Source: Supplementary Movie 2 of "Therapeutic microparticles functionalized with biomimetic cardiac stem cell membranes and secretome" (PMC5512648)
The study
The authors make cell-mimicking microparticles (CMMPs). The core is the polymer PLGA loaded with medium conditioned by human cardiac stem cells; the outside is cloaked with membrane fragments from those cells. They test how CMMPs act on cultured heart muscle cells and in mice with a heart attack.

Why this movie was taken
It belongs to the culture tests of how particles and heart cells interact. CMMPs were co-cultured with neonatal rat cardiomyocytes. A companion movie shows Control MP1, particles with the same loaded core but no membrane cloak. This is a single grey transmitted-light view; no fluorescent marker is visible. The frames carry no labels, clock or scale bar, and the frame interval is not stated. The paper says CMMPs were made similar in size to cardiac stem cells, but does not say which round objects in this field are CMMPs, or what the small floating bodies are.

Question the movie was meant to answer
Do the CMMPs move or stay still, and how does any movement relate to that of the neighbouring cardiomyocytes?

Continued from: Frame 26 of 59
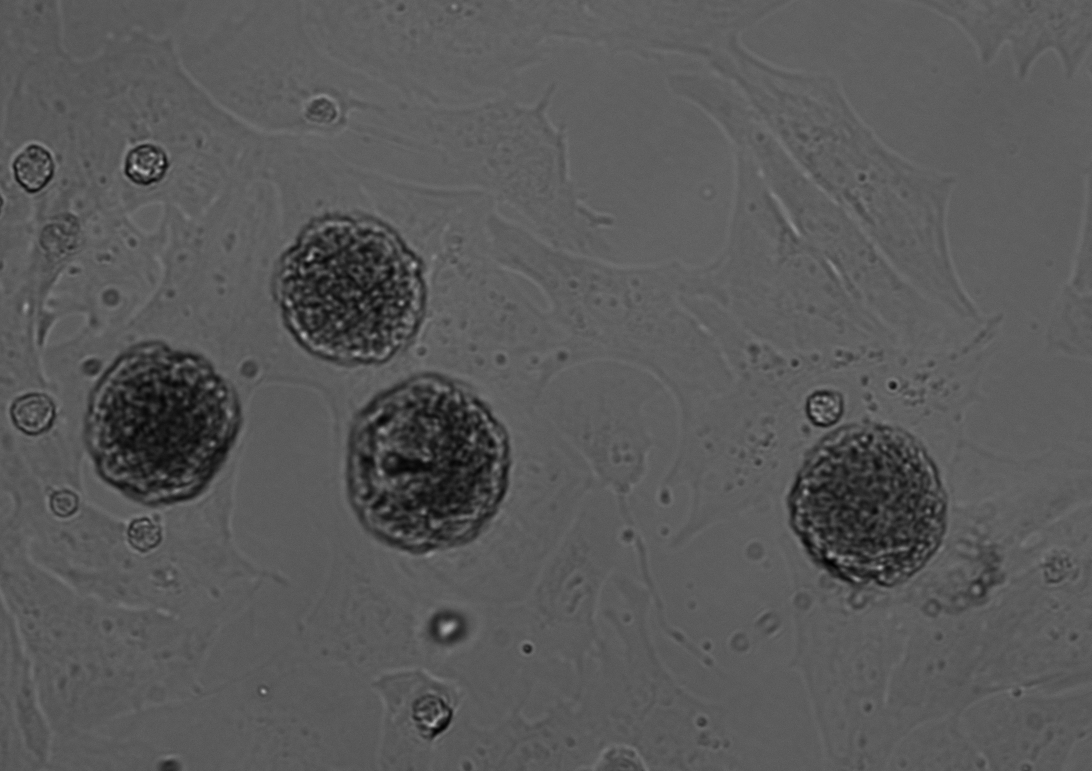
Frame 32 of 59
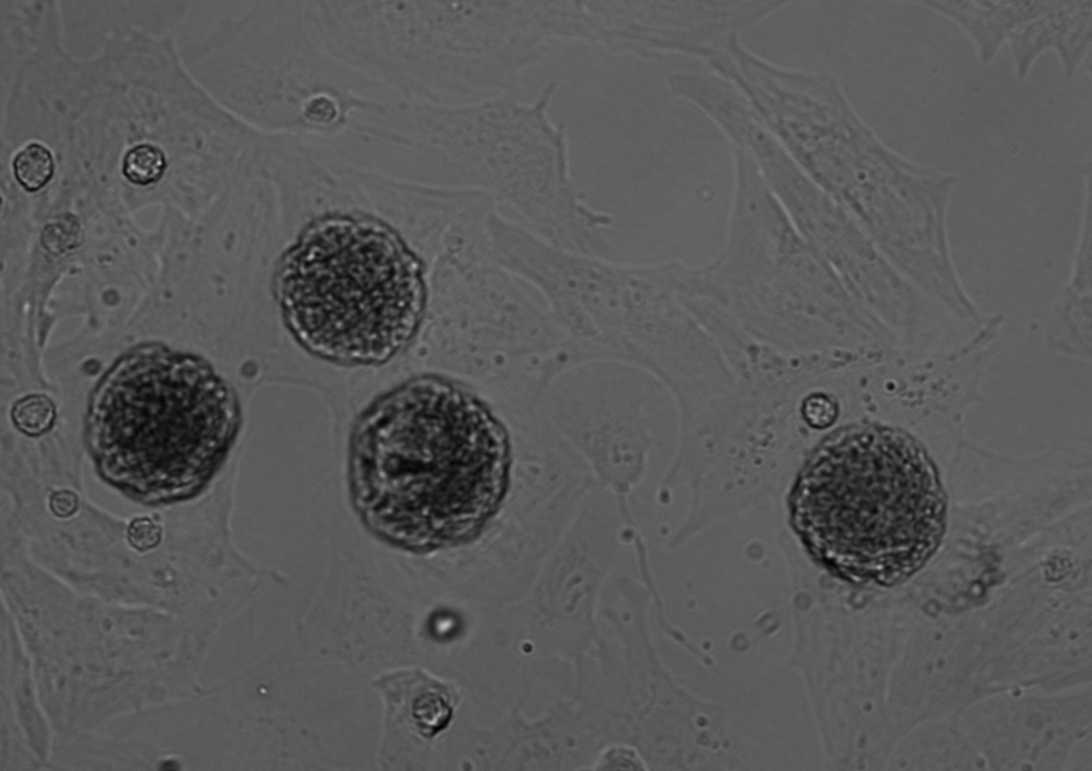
The cell layer contracts twice here. The small round body beside the isolated sphere holds still through frame 29, moves toward the cells on its left at frame 30, is back at frame 31, then moves the same way again at frame 32. Frame 30 fits the usual spacing, but the pull only two frames later does not. An early extra beat could do this, or the frames may sample a faster rhythm too sparsely or unevenly, so the usual spacing should not be read as the pacemaker period.

Both contractions involve the whole sheet. The large pointed cell's streaks dim each time, and cells at the top and lower left shift in the same steps. In the upper left culture, two small bodies come slightly closer, as if the cells between them were shortening.

The lower and upper spheres of the group of three turn in opposite directions at both pulls, by about one and a half and just under one degree, and return at frame 31. The extra contraction moves them as far as the ordinary one. The isolated sphere turns by about a third of a degree. The blurred body wobbles even between pulls, as a free body would.

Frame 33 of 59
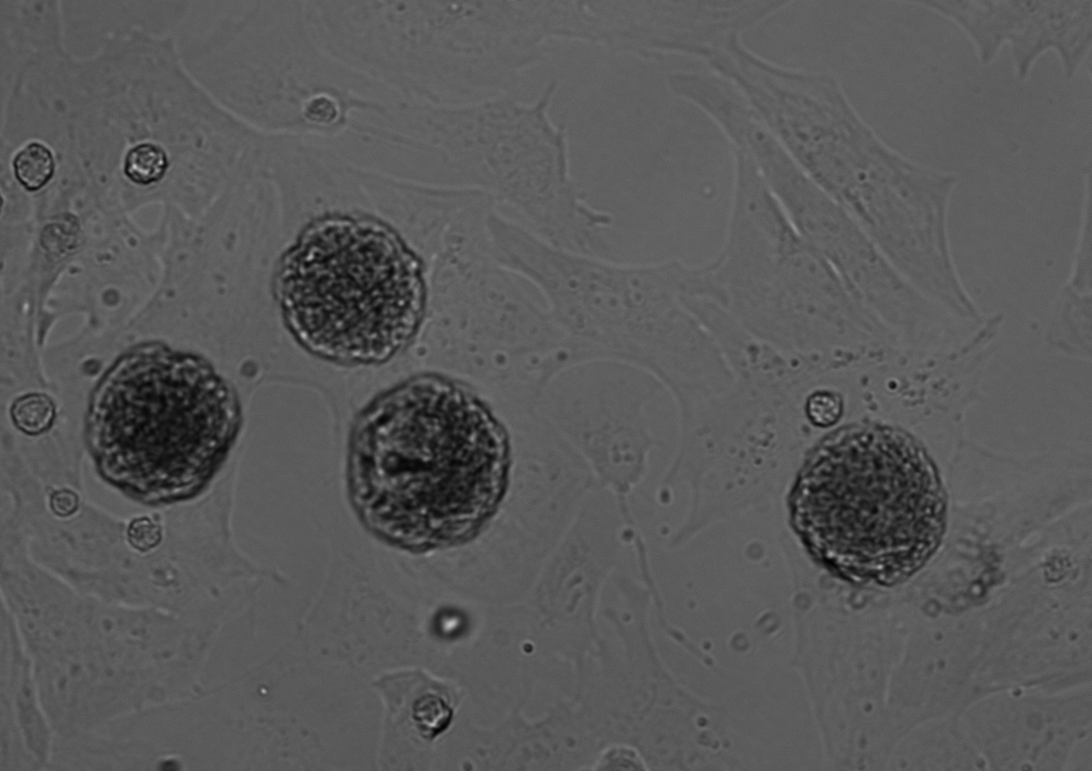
The cell layer relaxes after the extra pull at frame 32. The small round body beside the isolated sphere springs back away from the cells on its left, a dark granule near it follows, and the large pointed cell's streaks regain contrast. The quick recoil makes frame 32 look like a complete beat, although sparse sampling of a faster rhythm remains possible. In the upper left culture, the two small bodies separate again, so that region probably relaxes in the same step.

The lower sphere of the group of three edges back toward the left-hand sphere and turns back by about one and a half degrees; the upper one turns back the other way by just under one degree. The isolated sphere returns by about a quarter of a degree. Passive recoil of the layer would do all of this, and it does not require that a CMMP's membrane cloak be bound.

The blurred body moves away from the left-hand sphere, as in the relaxations at frames 10 and 26 but not 20. It makes steps of this size during rest as well, so this is weak evidence that beats stir the medium.

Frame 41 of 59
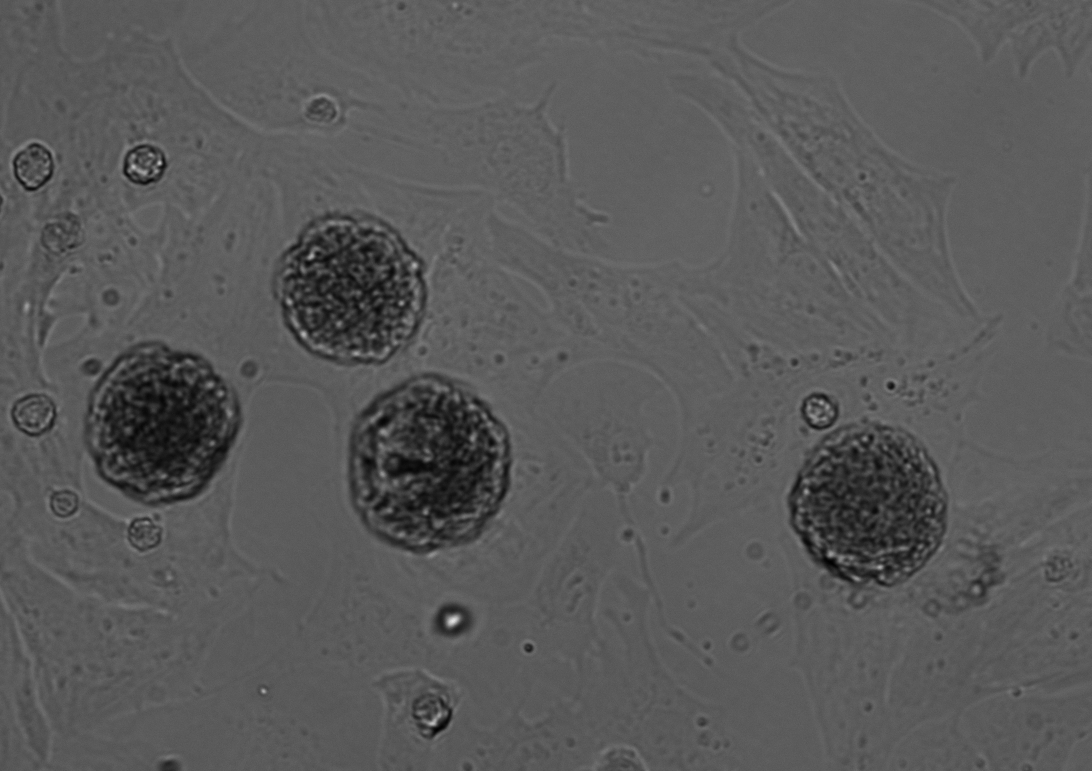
The cell layer contracts at frame 37, relaxes by frame 38 and contracts again at frame 41. Both times, the small round body beside the isolated sphere moves toward the cells on its left and the large pointed cell's streaks lose contrast. At frame 41 two small bodies in the upper left culture again sit slightly closer, and cells at the top and lower left shift in the same step, so distant cells probably share the beat through electrical coupling. The last two gaps, five and four frames, lie within the usual spread.

The lower sphere of the group of three edges away from the left-hand sphere and turns at both pulls, by a little over one degree and then one and a half, returning between them; the upper one turns the opposite way by about a degree each time. The left-hand sphere turns strongly at frame 37 but hardly at 41, and moves a little at frame 39 without a beat, so its link to the layer is looser. If these are CMMPs, the sheet is moving them, though membrane-mediated binding remains unproven.

The blurred body drifts on past frame 37 without springing back, as expected of a body in medium.

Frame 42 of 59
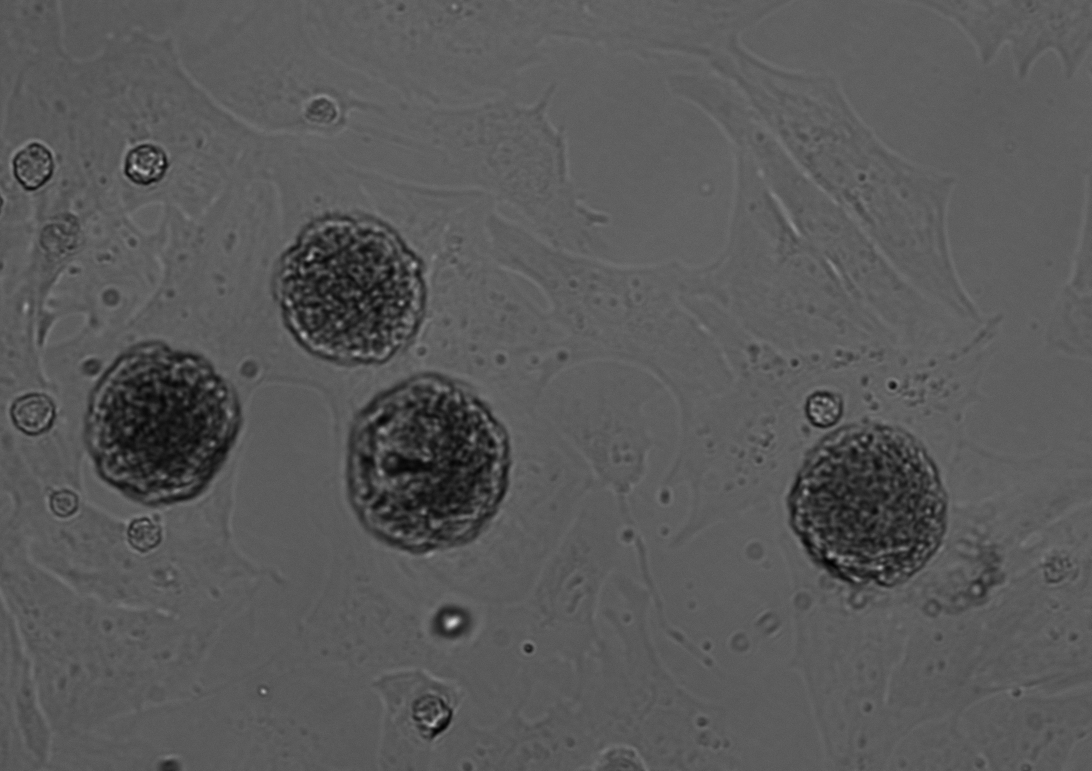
The cell layer relaxes after its frame 41 pull, again within one frame. The small round body beside the isolated sphere springs back away from the cells on its left, and the large pointed cell's streaks regain contrast. In the upper left culture the two small bodies separate slightly, so distant cells probably relax in step through electrical coupling.

The lower sphere of the group of three edges back toward the left-hand sphere and turns back by about one and a half degrees. Both its margins shift the same way, which means that the whole sphere moves rather than changing shape. The upper sphere turns back the other way by a little under one degree. If they are CMMPs, elastic recoil of the layer is probably carrying them passively, but adhesion through the membrane cloak is still untested. The isolated sphere returns by about a third of a degree.

The blurred body hardly moves in this step. A complete relaxation of the layer has left it in place, so any push it gets from the beat must be weak.

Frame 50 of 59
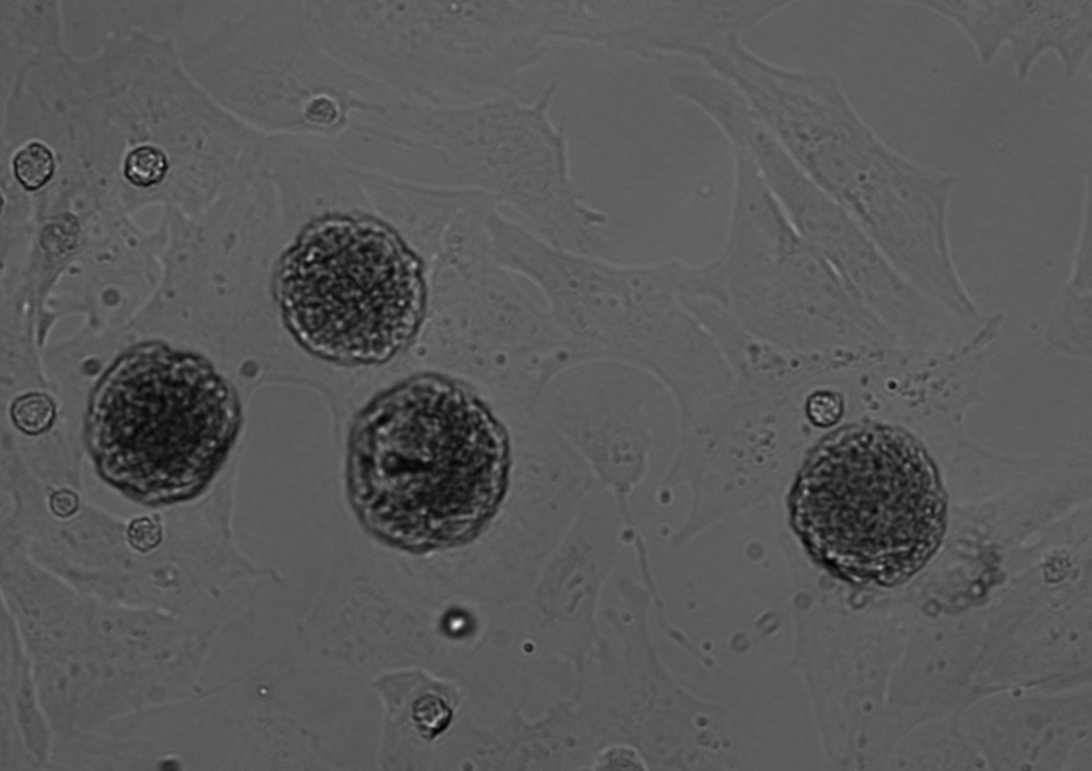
The cell layer contracts again at frame 46 and relaxes by frame 47. The small round body beside the isolated sphere moves toward the cells on its left and springs back within one frame, and the large pointed cell's streaks dim and recover. This pull comes five frames after the last. By frame 50 the layer looks at rest.

The lower sphere of the group of three edges away from the left-hand sphere at the pull, turning by about one and a half degrees, and returns with relaxation. Its dark internal feature shifts with it, so the whole sphere is displaced. The upper sphere turns the opposite way by about one degree. If they are CMMPs, the beating layer is probably carrying them passively, whether through membrane binding or simple contact. The isolated sphere barely responds, and the left-hand sphere turns by nearly a degree at frame 44, between beats, as a loosely seated body might.

The blurred body moves in small steps at frames 43 and 49, while the layer rests, as well as around the pull, and ends about an eighth of its width farther from the left-hand sphere. That fits a body moving freely in medium.

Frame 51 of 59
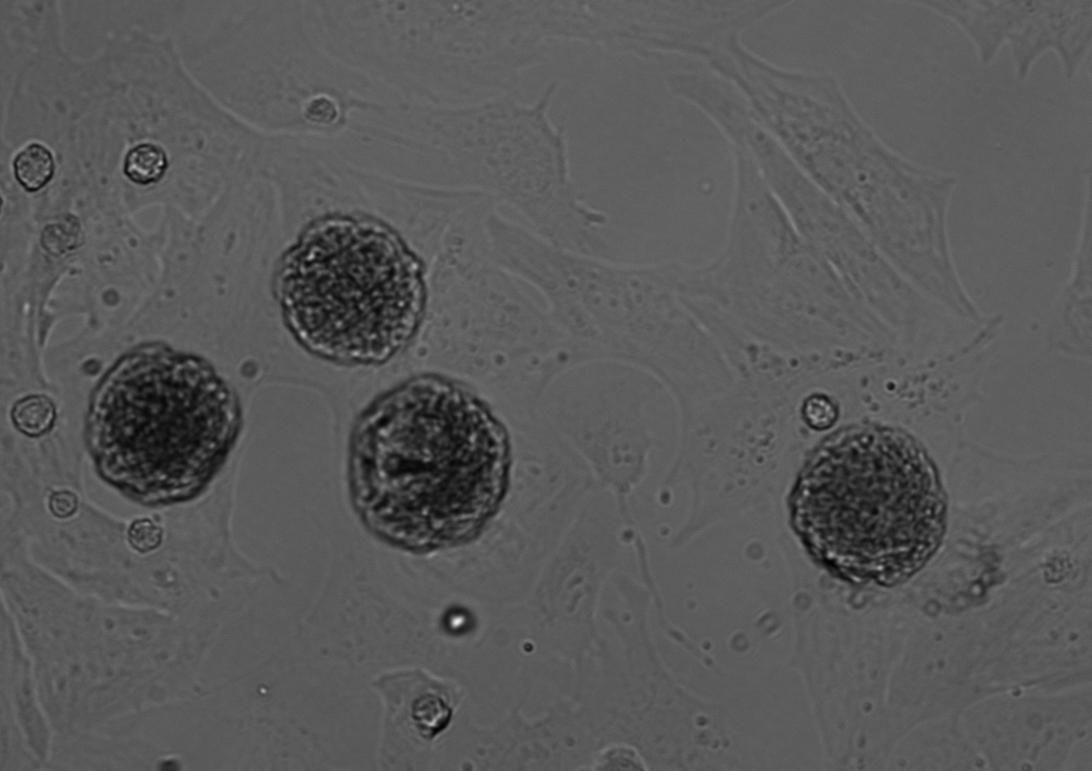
The cell layer contracts again, five frames after the last pull. The small round body beside the isolated sphere moves toward the cells on its left, a dark granule near it follows, and the large pointed cell's streaks lose contrast as its bundles probably shorten. In the upper left culture, small bodies shift in the same step but in different directions, so several contracting cells are probably deforming the sheet locally; a shift of the whole image would carry everything one way.

The lower sphere of the group of three edges away from the left-hand sphere and turns by about 1.3 degrees. Turning explains why its near margin moves more than its far one: rotation and displacement add on one side and partly cancel on the other, without the sphere changing shape. The upper sphere turns the opposite way by about a degree, and the left-hand one by a little over a degree. If they are CMMPs, the layer is probably turning them in place. The isolated sphere barely moves.

The blurred body makes only a trace of movement, which weakens any link between it and the beat.

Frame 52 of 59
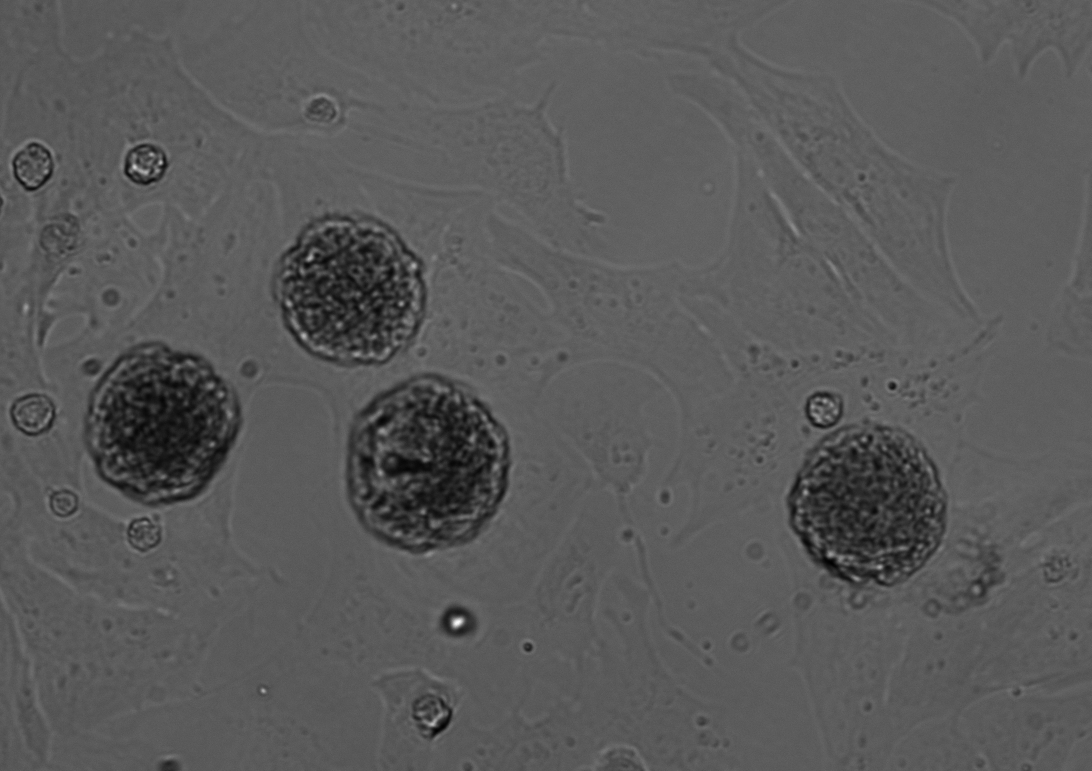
The cell layer relaxes after its frame 51 pull, again within one frame, as expected once calcium is cleared and the stretched layer rebounds. The small round body beside the isolated sphere springs back away from the cells on its left, a dark granule near it follows by less, and the large pointed cell's streaks sharpen. Along the left side of the culture, small bodies reverse their slight, differently directed shifts in the same step, which supports local deformation by several coupled cells.

The three grouped spheres turn back to their resting angles by a little over a degree each, the lower one against the direction of the upper, and the lower one edges back toward the left-hand sphere. Its near margin moves most because turning and displacement add there. If they are CMMPs, the layer is probably moving them passively, though binding remains unproven. The isolated sphere returns by only about a fifth of a degree.

The blurred body makes only a trace of movement, too small to link to the beat.

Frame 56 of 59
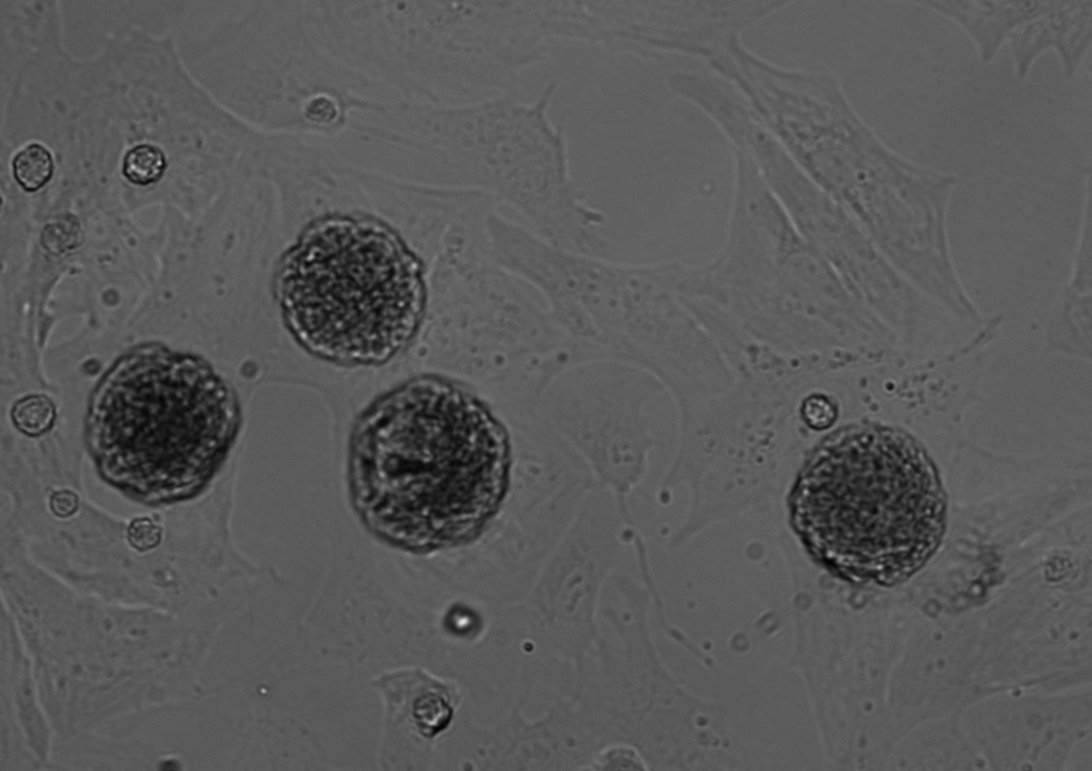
The cell layer rests through frame 55, then contracts at frame 56. The small round body beside the isolated sphere moves toward the cells on its left in one step, a dark granule follows by less, and the large pointed cell's streaks dim. Three successive five-frame gaps suggest a steady pacemaker with an occasional early beat, as at frame 32, although sparse sampling of a faster rhythm remains possible.

Cells at the top of the culture, at the lower left and below the isolated sphere shift in the same step, and one small body in the upper left moves leftward, again pointing to shortening of coupled cells across the sheet.

The lower sphere of the group of three edges away from the left-hand sphere and turns by about one and a half degrees, while the upper one turns the opposite way by about 0.8 degrees. Both are turning in place rather than deforming. The isolated sphere turns by about a quarter of a degree.

The blurred body moves outward at frame 53, during rest, and its bright centre softens slightly by frames 55 and 56; it may be tilting or changing depth in the medium.

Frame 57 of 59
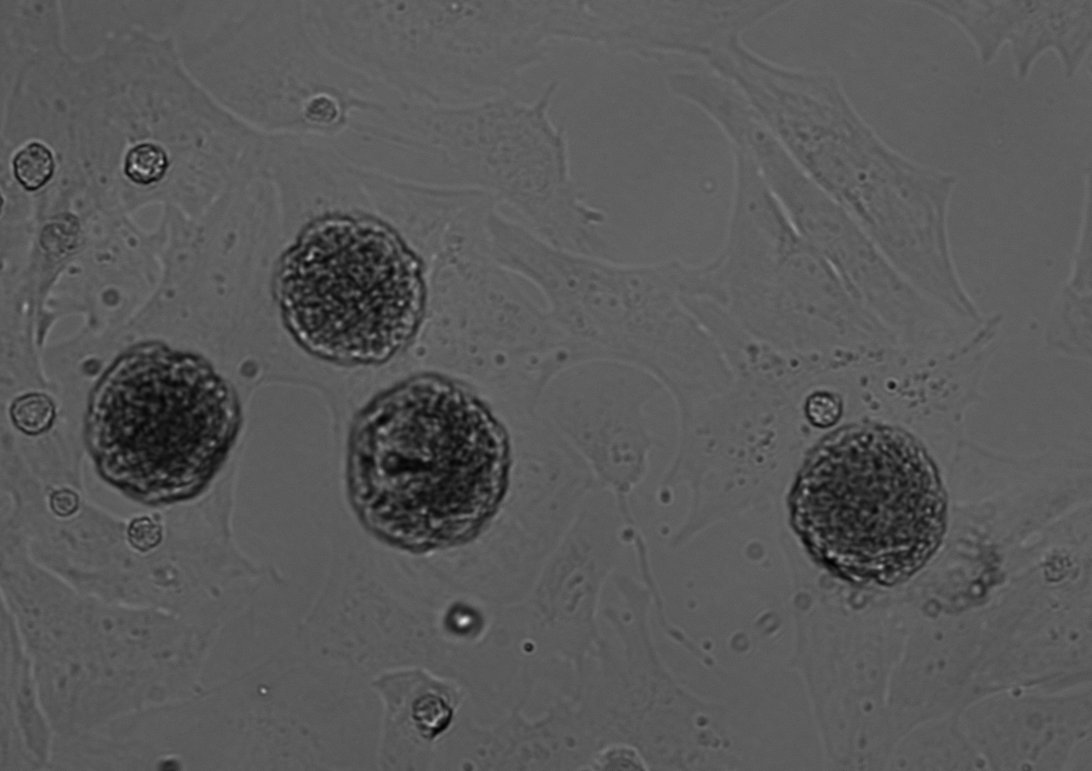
The cell layer relaxes after its frame 56 pull, again within one frame. The small round body beside the isolated sphere springs back away from the cells on its left, a dark granule follows by less, and the large pointed cell's streaks sharpen. In the upper left culture, one small body moves back rightward, so the cells there probably relax in the same step.

The lower sphere of the group of three shifts back toward the left-hand sphere and turns back by over one degree. Its dark internal feature and lower edge go the same way, so the whole sphere returns rather than one margin. The upper sphere turns back the other way by about half a degree in this step. If they are CMMPs, the layer is probably carrying them passively; whether the membrane cloak binds them there remains untested. The isolated sphere returns by about a third of a degree, close to the smallest turn that can be told from rest.

The blurred body makes only a trace of movement, too little to link to the beat.

